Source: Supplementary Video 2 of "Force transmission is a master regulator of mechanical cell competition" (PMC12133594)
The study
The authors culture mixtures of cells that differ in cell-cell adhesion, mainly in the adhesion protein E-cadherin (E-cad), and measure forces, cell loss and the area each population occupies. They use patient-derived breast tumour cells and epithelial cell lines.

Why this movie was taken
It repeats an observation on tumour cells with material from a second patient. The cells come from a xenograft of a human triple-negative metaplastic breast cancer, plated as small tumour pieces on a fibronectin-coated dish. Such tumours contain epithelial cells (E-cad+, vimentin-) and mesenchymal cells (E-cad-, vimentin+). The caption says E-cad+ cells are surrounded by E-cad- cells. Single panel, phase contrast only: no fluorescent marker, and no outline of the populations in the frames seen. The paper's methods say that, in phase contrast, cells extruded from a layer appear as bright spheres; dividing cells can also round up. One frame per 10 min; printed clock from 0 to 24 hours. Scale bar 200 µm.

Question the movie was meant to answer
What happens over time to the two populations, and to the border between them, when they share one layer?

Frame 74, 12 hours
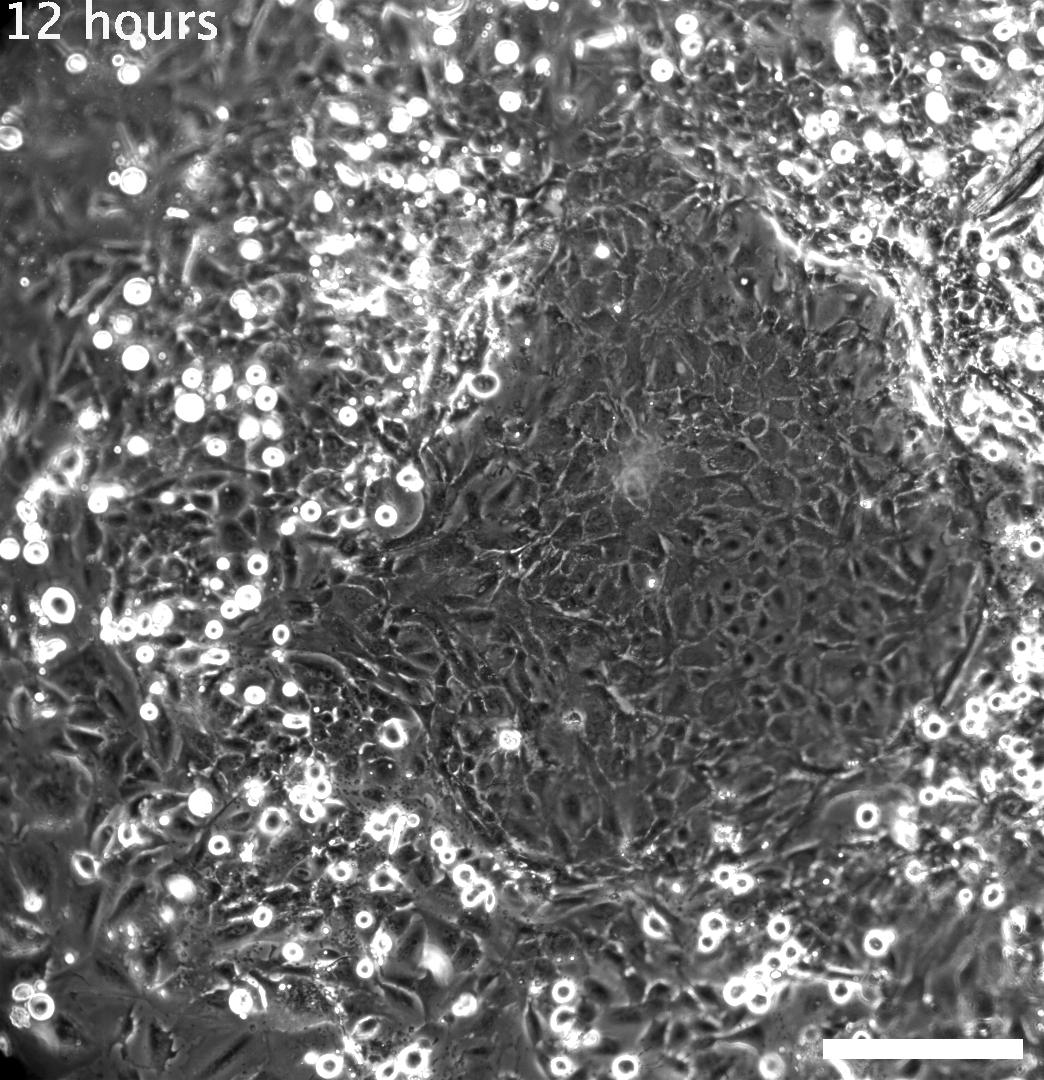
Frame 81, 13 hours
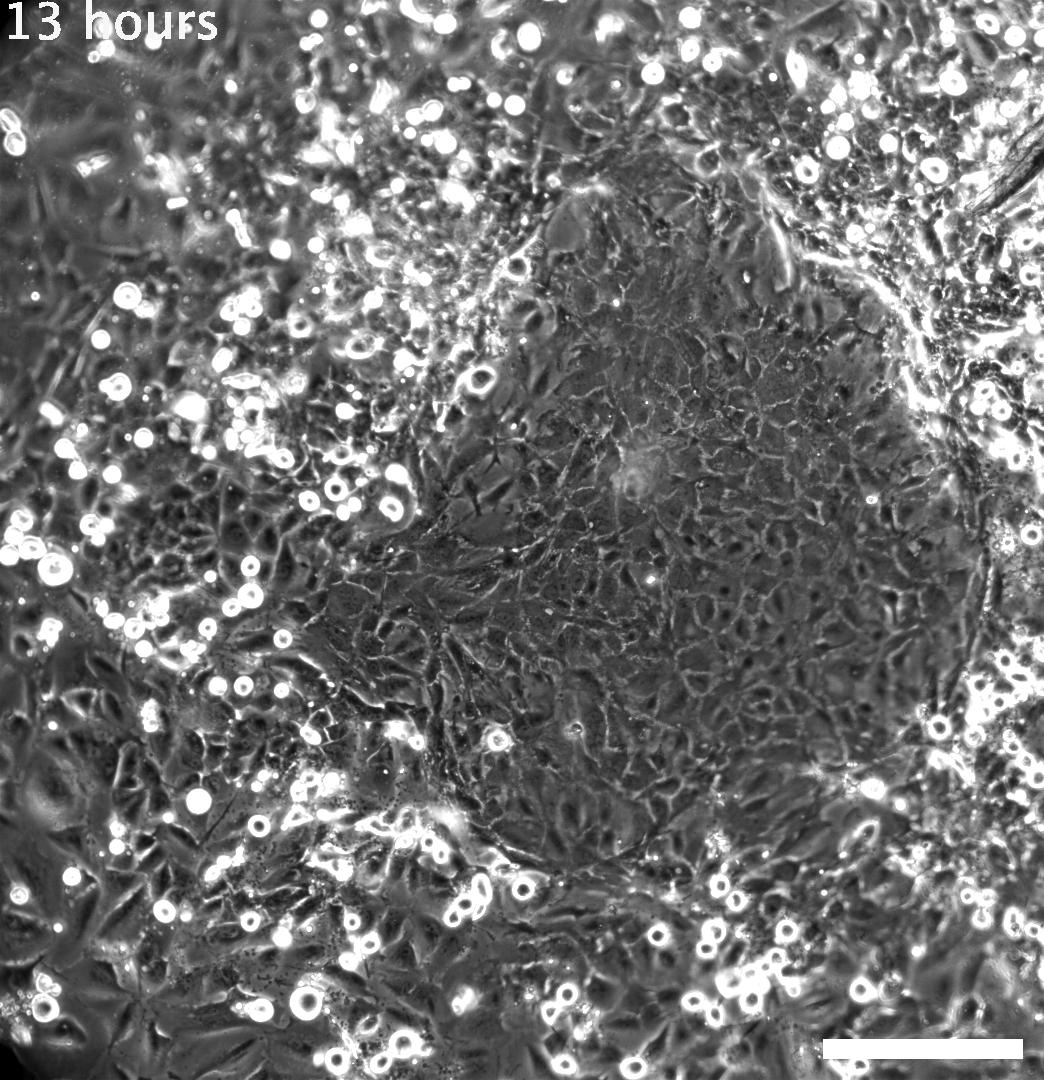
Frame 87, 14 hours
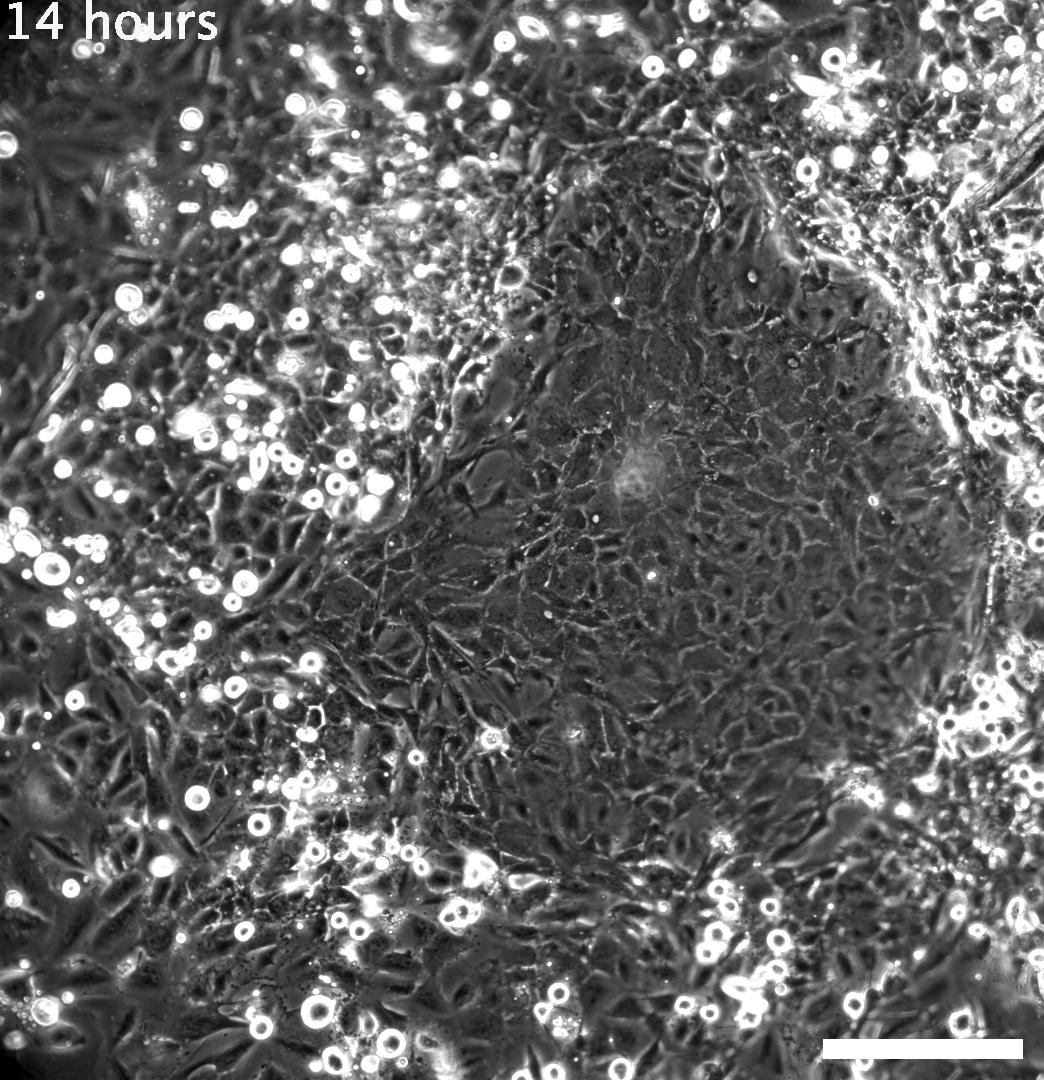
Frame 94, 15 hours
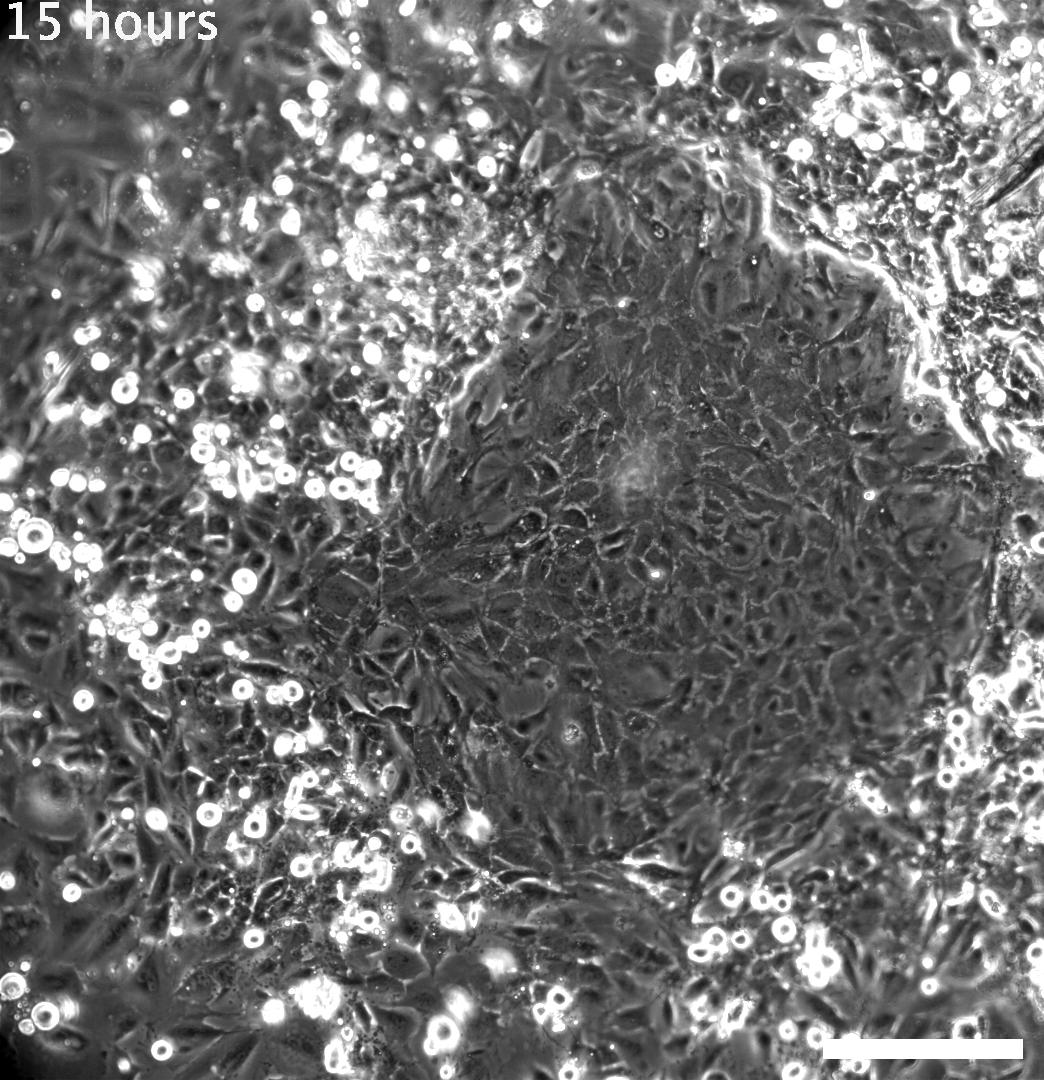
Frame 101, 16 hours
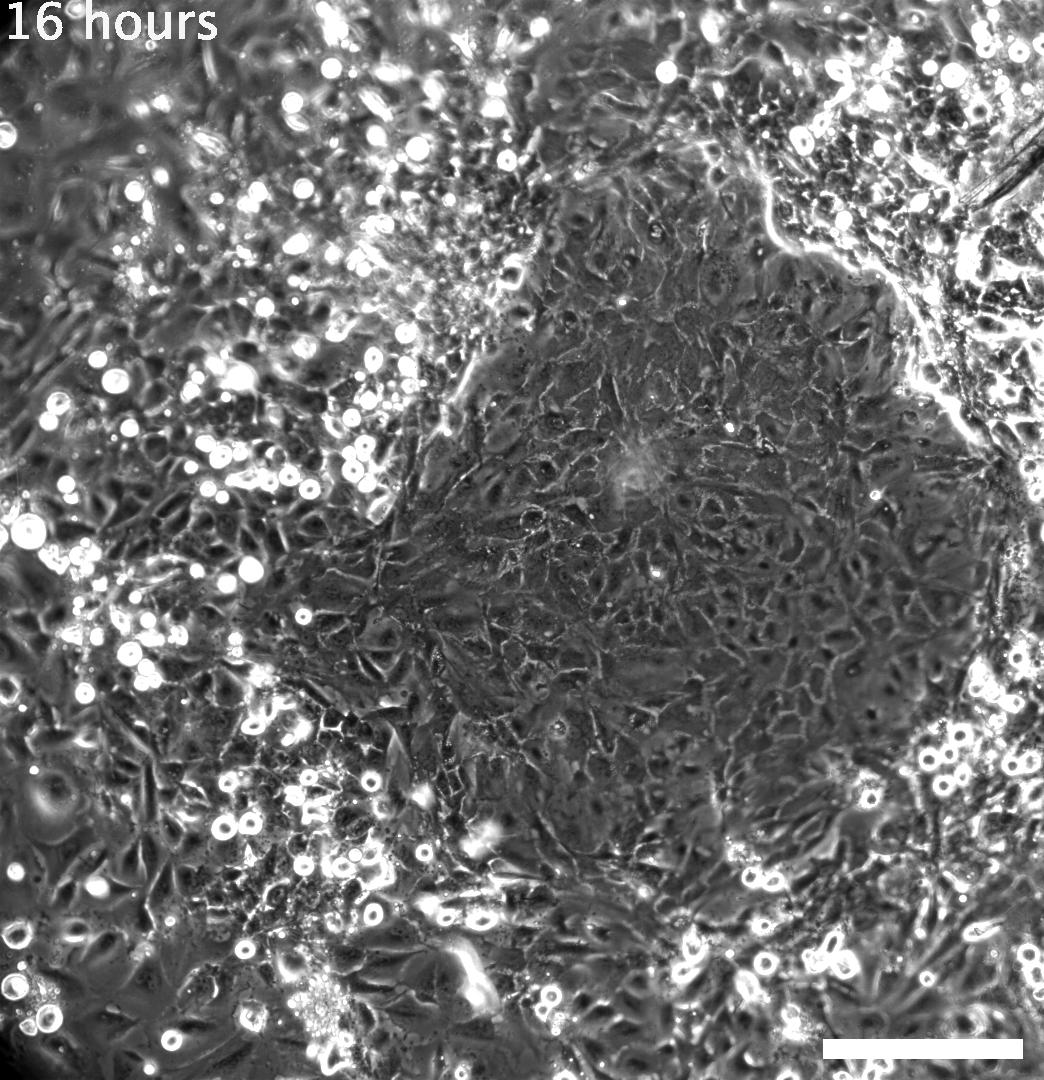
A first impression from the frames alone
The left tip may grow partly by recruiting or converting outside cells into the flat sheet. Seen: polygonal cells with dark bodies and bright outlines lie ahead of the tip at about 12-17 hours. Later the same corridor is occupied by broad, flat cells continuous with the island, with rounded cells confined to its two sides. The summary measured a visible front advance of 130-150 µm but only about 60-110 µm for tracked cells behind it. Inference: part of this gain could be a change of state, with outside cells flattening and joining the sheet, possibly hybrid or E-cad-regaining cells. That would be a different way to win area from displacing or killing neighbours. Fast leader cells or island cells sliding under the outside layer could give the same picture.

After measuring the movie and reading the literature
Origin of cells filling the tip is unresolved
The flat tip of the tumour island does grow into the corridor, and one large flat cell followed for 24 hours was already flat at the island's edge at the start, but nearly half of the gained area cannot be traced and the edge is drawn without a marker, so joining by some outside cells is neither shown nor excluded.

The test that would decide this comes first, because it did not come out cleanly. I traced the corridor area gained by frame 147 back to frame 1 and compared it with the authors' own starting outline. Of 64 cell-sized tiles, 36 passed a return test and 28 did not. Of the 36, 17 began inside the outline and 19 outside, though 16 of those 19 lay within 25 µm of the line and only 3 further out (39-47 µm). In the front half, 0 of 31 reliable tracers began inside, and 12 began more than 20 µm outside. Controls behaved: 164 of 166 island tracers stayed inside and 0 of 43 outside tracers appeared inside. So "every tip cell came from inside the island" is not shown. Nor is wholesale recruitment, since most traceable material comes from within one cell width of a line whose position I know only to about 20 µm.

The appearance the first reader described is there: small dark and spindle cells ahead of the tip around frames 74-94, and later broad flat cells in the same corridor. Their supporting argument, that the front outruns the cells, does not hold for the one front cell I could follow. Cell K moved about 110-115 µm and its leading edge about 145 µm, as it also lengthened (edges by eye). Cells further back move less, so they lag any front. A strip of border in the first patient's movie shows the same gradient.

K was flat and granular throughout, so no change of state was seen in this one cell. But it sat on, or about 10 µm outside, the authors' line, so its starting identity is open. One dark cell touching it was lost, rounding at frames 95-97 and collapsing at 122-127. One rounded cell became a flat patch between frames 88 and 89, which could be re-spreading, lysis or overlap.

Supplementary Fig. 1C is this movie and draws the tip growing, mostly in the first 12 hours. Supplementary Fig. 5C shows extrusions near the border in another xenograft field. The passages I read do not address where the tip cells come from. Neighbour-induced E-cadherin return in breast cancer cells is known after 6 days with hepatocytes (PMC2907333), much slower than this movie.

Conclusion: migration and stretching of island and margin cells is the likeliest main cause (about 65%); incorporation of some outside cells is possible (about 18%); conversion of state is untested and unlikely (about 6%). A live E-cad reporter or permanent label is needed.

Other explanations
1. Outside cells taken into the sheet without a change of state, or an initial outline drawn one cell too far in.
For: front tracers end just outside the line; K itself straddles or lies just outside it.
Against: outline conversion error is about 20 px, and flow can stall at a bright boundary, which would bias tracks outward. About 20% that outside cells make a real contribution.

2. True conversion (outside cells regaining E-cad).
For: one rounded cell lost its bright halo between frames 88 and 89 and left a flat granular patch, with a ruffled cell near there at frames 105-112.
Against: lysis or a cell moving over the spot looks the same; published re-expression was read at 6 days. About 6%.

3. Leader cells with long lamellae from the margin.
For: flat streaks from the tip at frames 64-76; lead spindle cell traced to x≈414 at frame 1, without a return test. Compatible with the best explanation.

4. Sliding under the outside layer. Not testable in phase contrast; about 10%.

5. Drift. At most 10 px against about 110 px; rejected.

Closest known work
PMC12133594 (source, opened): same tip growth drawn in Supplementary Fig. 1C, explained by spreading and elimination. Left over: no cell-origin tracing; this report adds an inconclusive one.

PMC2907333 (opened at keyword passages), nearest for conversion: E-cad-negative breast cancer cells, and some primary explants, re-express E-cadherin after 6 days with hepatocytes. Same idea of a neighbour-induced switch; differs in partner and timescale.

PMC6617164 (opened at keyword passages): sorted mesenchymal breast cancer cells drift back to a mixed state, over eight weeks in that line. No spatial border.

PMC6110746 (search abstract only): followers' forces select leaders at free epithelial margins. No opposing cells.

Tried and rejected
- My first version said most corridor cells trace to inside the island (85%). The count in a check and the overlay in a check did not support that; narrowed and lowered.
- A first debris track was seeded about 75 px off the debris spot and not used.
- Flow tracers near the front lock onto rounded cells. Return error there is 17-45 px (median), and only 14% of tracers in the strip ahead of K passed a 10 px test.
- That strip at frame 74 traces to x=289-399 at frame 1 (10th-90th percentile), partly outside the initial tip: against my reading, though unreliable.
- Sphere two-lobed at frames 113-116 considered as a division; both lobes then collapsed, but a failed division is not excluded.
- First flow run saved nothing; redone on a smaller field.
- MDCK movies not opened: the losers are knockouts and cannot regain E-cad.

